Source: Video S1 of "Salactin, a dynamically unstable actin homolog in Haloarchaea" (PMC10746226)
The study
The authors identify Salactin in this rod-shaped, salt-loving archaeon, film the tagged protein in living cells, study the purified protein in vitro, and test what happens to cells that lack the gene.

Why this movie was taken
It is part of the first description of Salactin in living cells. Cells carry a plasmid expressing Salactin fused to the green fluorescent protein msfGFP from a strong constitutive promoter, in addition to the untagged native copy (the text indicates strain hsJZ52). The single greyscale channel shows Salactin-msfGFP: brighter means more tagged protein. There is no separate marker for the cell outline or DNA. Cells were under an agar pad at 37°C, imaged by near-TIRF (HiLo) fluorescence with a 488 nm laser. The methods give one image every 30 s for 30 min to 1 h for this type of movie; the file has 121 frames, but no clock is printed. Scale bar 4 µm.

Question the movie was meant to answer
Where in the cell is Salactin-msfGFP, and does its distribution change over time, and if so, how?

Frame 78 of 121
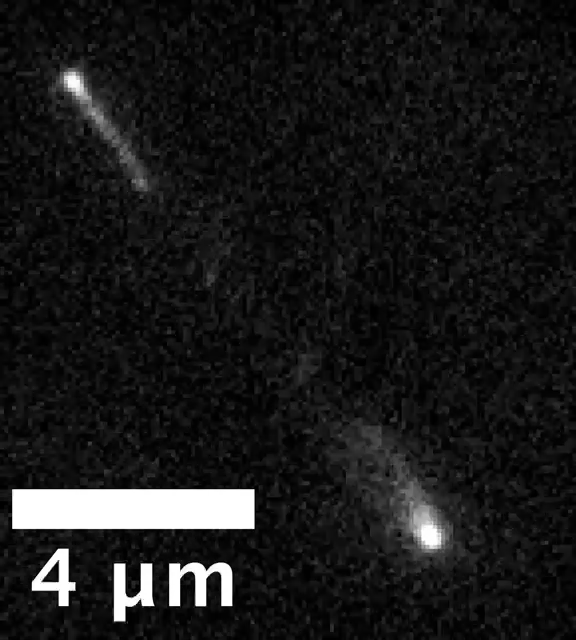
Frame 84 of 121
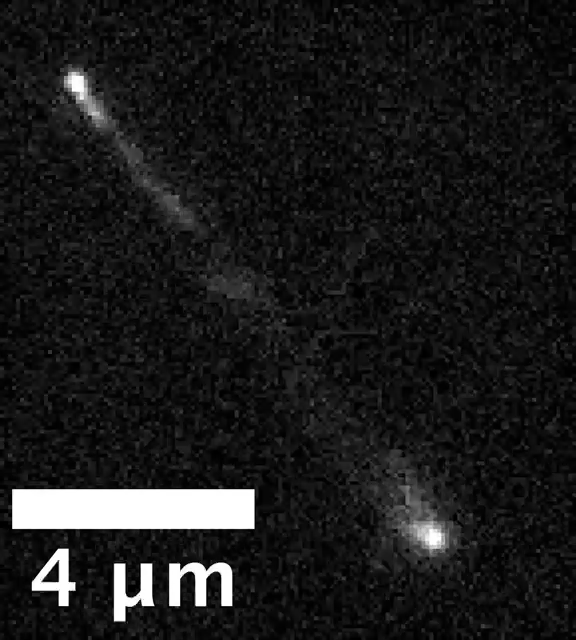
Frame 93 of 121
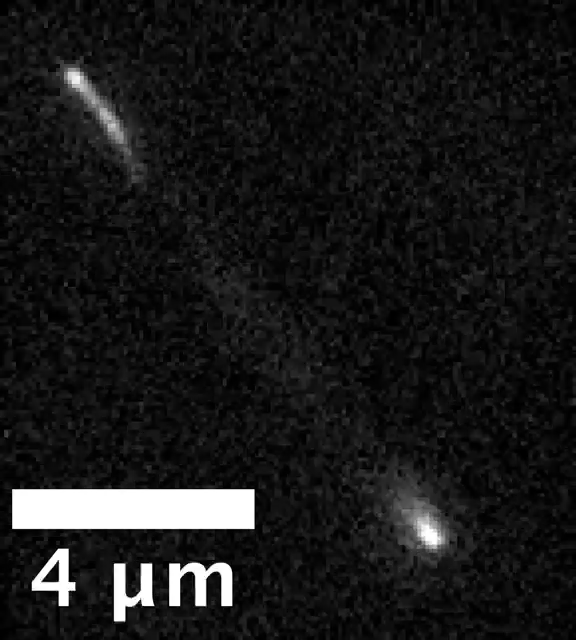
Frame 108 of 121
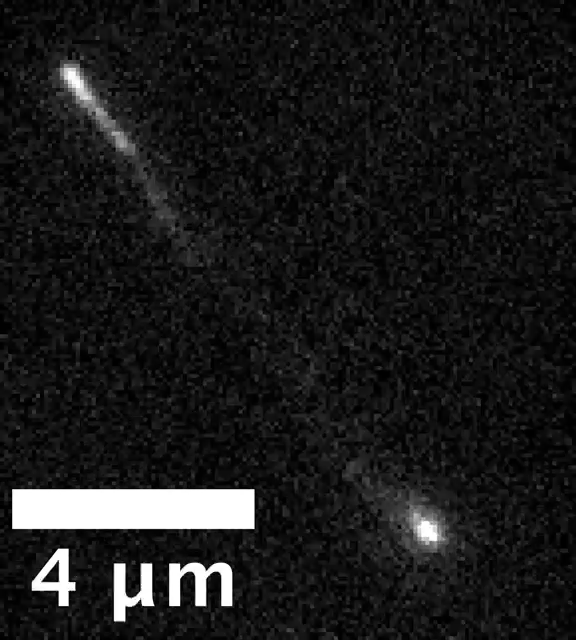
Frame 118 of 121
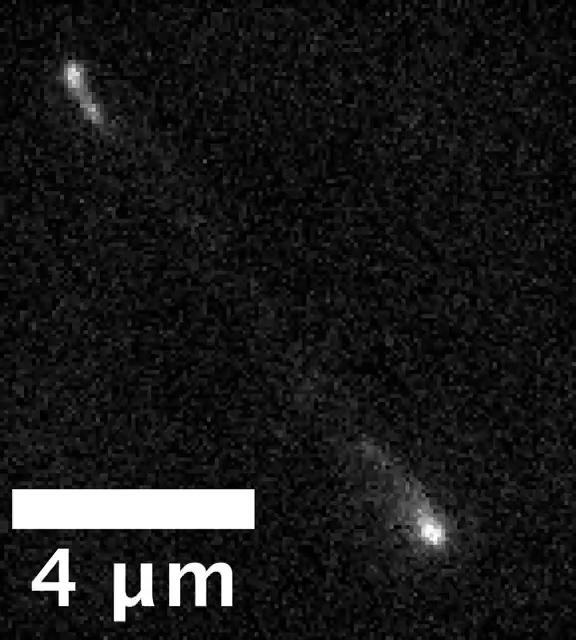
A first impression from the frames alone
Recurrent Salactin patch near midcell, close to where the longest filaments collapse. Seen: a faint patch or haze edge returns in a narrow zone ahead of the tip. It is weak in frames 78-79, an elongated bar set at an angle to the rod axis in 83-84, a fairly sharp haze edge in 97-100, and a patch again in 114. By my notes, the two longest filaments reached about 3.8 and 3.9 µm, the edge of this zone, before most of their length was lost within 30 s. Inference: a fixed object there (nucleoid edge, nascent division site, cell-cell junction or DNA cargo) could hold Salactin oligomers and affect tip stability. The patch was present before the tip arrived, so it is not only debris from collapse. Caution: only two collapses occurred there, others happened at about 2.4 and 3.4 µm, and the patch is close to noise.

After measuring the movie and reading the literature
Short-lived Salactin patches away from the poles
In one long archaeal cell a faint clump of an actin-like protein appeared once, for about eleven minutes, away from the poles where its filaments start; two of four other movies checked show briefer detached clumps, and nothing shows a fixed site or an effect on filament collapse.

Salactin filaments in this archaeon grow from the cell poles and collapse suddenly. The first reader saw a faint patch short of midcell and suggested a fixed object there that might affect the growing tip. Neither a DNA nor a division marker exists in the movie, so that cause cannot be tested.

The patch is real: one episode in this one cell. Signal at 4.1-4.7 um from the upper pole doubles between frames 79 and 80, with peaks above the off-axis noise and a step three times any earlier change there. Dark gaps separate it from both polar filaments in frames 80-83.

It does not behave like a recurring fixed site. Over frames 80-101, about eleven minutes, the near edge holds at about 4.0-4.3 um while the far edge spreads to about 6 um, then the band fades. The zone is at baseline afterwards, apart from a two-frame spot after a collapse. An unbiased peak search finds repeated tracks near 6 um, where a side line joins the rod, and one track near 4 um.

The collapse link is not supported. One of four large upper-pole collapses met an existing patch, and the patch outlasted it.

Detached clumps appear in 2 of 4 other movies examined. S4 has one for about four minutes, but a filament end had been at that place earlier. S6 has one for about 25 seconds, and later a filament piece that left a pole. S2 and S3 show none clearly; S5 was not tested. These cases therefore support detached Salactin better than a midcell starting site.

The best reading, inferred, is a short-lived assembly not joined to either pole in the imaged layer. A filament from the other pole entering focus, an end-on view, or overlapping cells remain possible; at 10 um the rod is longer than almost all control cells in Fig S2. The spread, 2.0 nm/s, is slower than the mean filament growth of 3.88 nm/s, so I do not claim growth.

The paper shows these clumps without comment in the Fig 2B kymograph, Fig S4B and Fig S11. In a related archaeon, volactin forms patches that come and go, explained as views of anchored filament tips and independent of the division site. What is left as new is a further example, in three cells, for Salactin. Imaging with DNA and FtsZ markers and depth would decide its position and cause.

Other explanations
(1) Part of a lower-pole filament entering the focal layer (25%). For: broad, out-of-focus lower-pole signal; band joins that haze from frame 88. Against: dark gap from about 4.8 to 7 um in frames 80-83; lower-pole drop at 83-84 left the patch. (2) Membrane-anchored filament seen end-on, as for volactin: falls within the 55% if attached away from the poles, not separable. (3) Fixed landmark such as division site, nucleoid edge or DNA (6%). For: near edge steady for about 20 frames; the three cells' patches lie at 0.42-0.60 of length; S4's two patches flank a dim notch. Against: absent in frames 5-75 and 102-113, spreads and shifts, spots elsewhere. (4) Patch triggers catastrophe (2%): 1 of 4 collapses met a patch, 3 did not. (5) Debris of the collapse: excluded for 80-87, possible for 114-115. (6) Noise, bleaching, drift (under 3%): see step and nulls. (7) Overlapping or abutting cells (about 9%): the rod is 10.1 um, while nearly all control cells in Fig S2 are below about 7 um, and a side line joins at 6 um; no line is seen at 4.2 um. If the rod is two cells, 'midcell' has no meaning here.

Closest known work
Nearest: PMC10869688 (passages opened), volactin in Haloferax volcanii: patches that appear and disappear alongside elongation and fast depolymerisation, explained as top views of membrane-anchored filament tips, with filaments independent of the FtsZ division site. Same: transient patches of a dynamically unstable haloarchaeal actin. Left as new: the same kind of event for Salactin, in 3 cells, in rods whose filaments are described as pole-anchored. PMC10746226 (source, opened): patch visible in figures, not discussed. PMC4911067 (passages opened): ParM-YFP foci in occasional cells, possible filament start points; no catastrophe in vivo. PMC4244570 (abstract in search only): pole-anchored PhuZ centres phage DNA; related model, not tested here.

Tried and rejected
Against the finding: the recurrent position is about 6 um, not 3.6-4.3; one main episode only; 3 of 4 collapses had no patch; S2 and S3 lack clear cases. Against my own reading: edge spread is slower than mean growth; box fits worsen after frame 87; some frames do not clear the on-axis level; S6 spot lasted only about 25 s; S4 patch sits where a filament end was earlier, and the S6 piece came from a pole. Methods discarded: first tip tracker lost dim filaments; automatic searches mostly pick filament ends, and a check positions are not drift corrected (up to 0.3 um). Dark notch near 5 um in the main cell is too shallow to use.

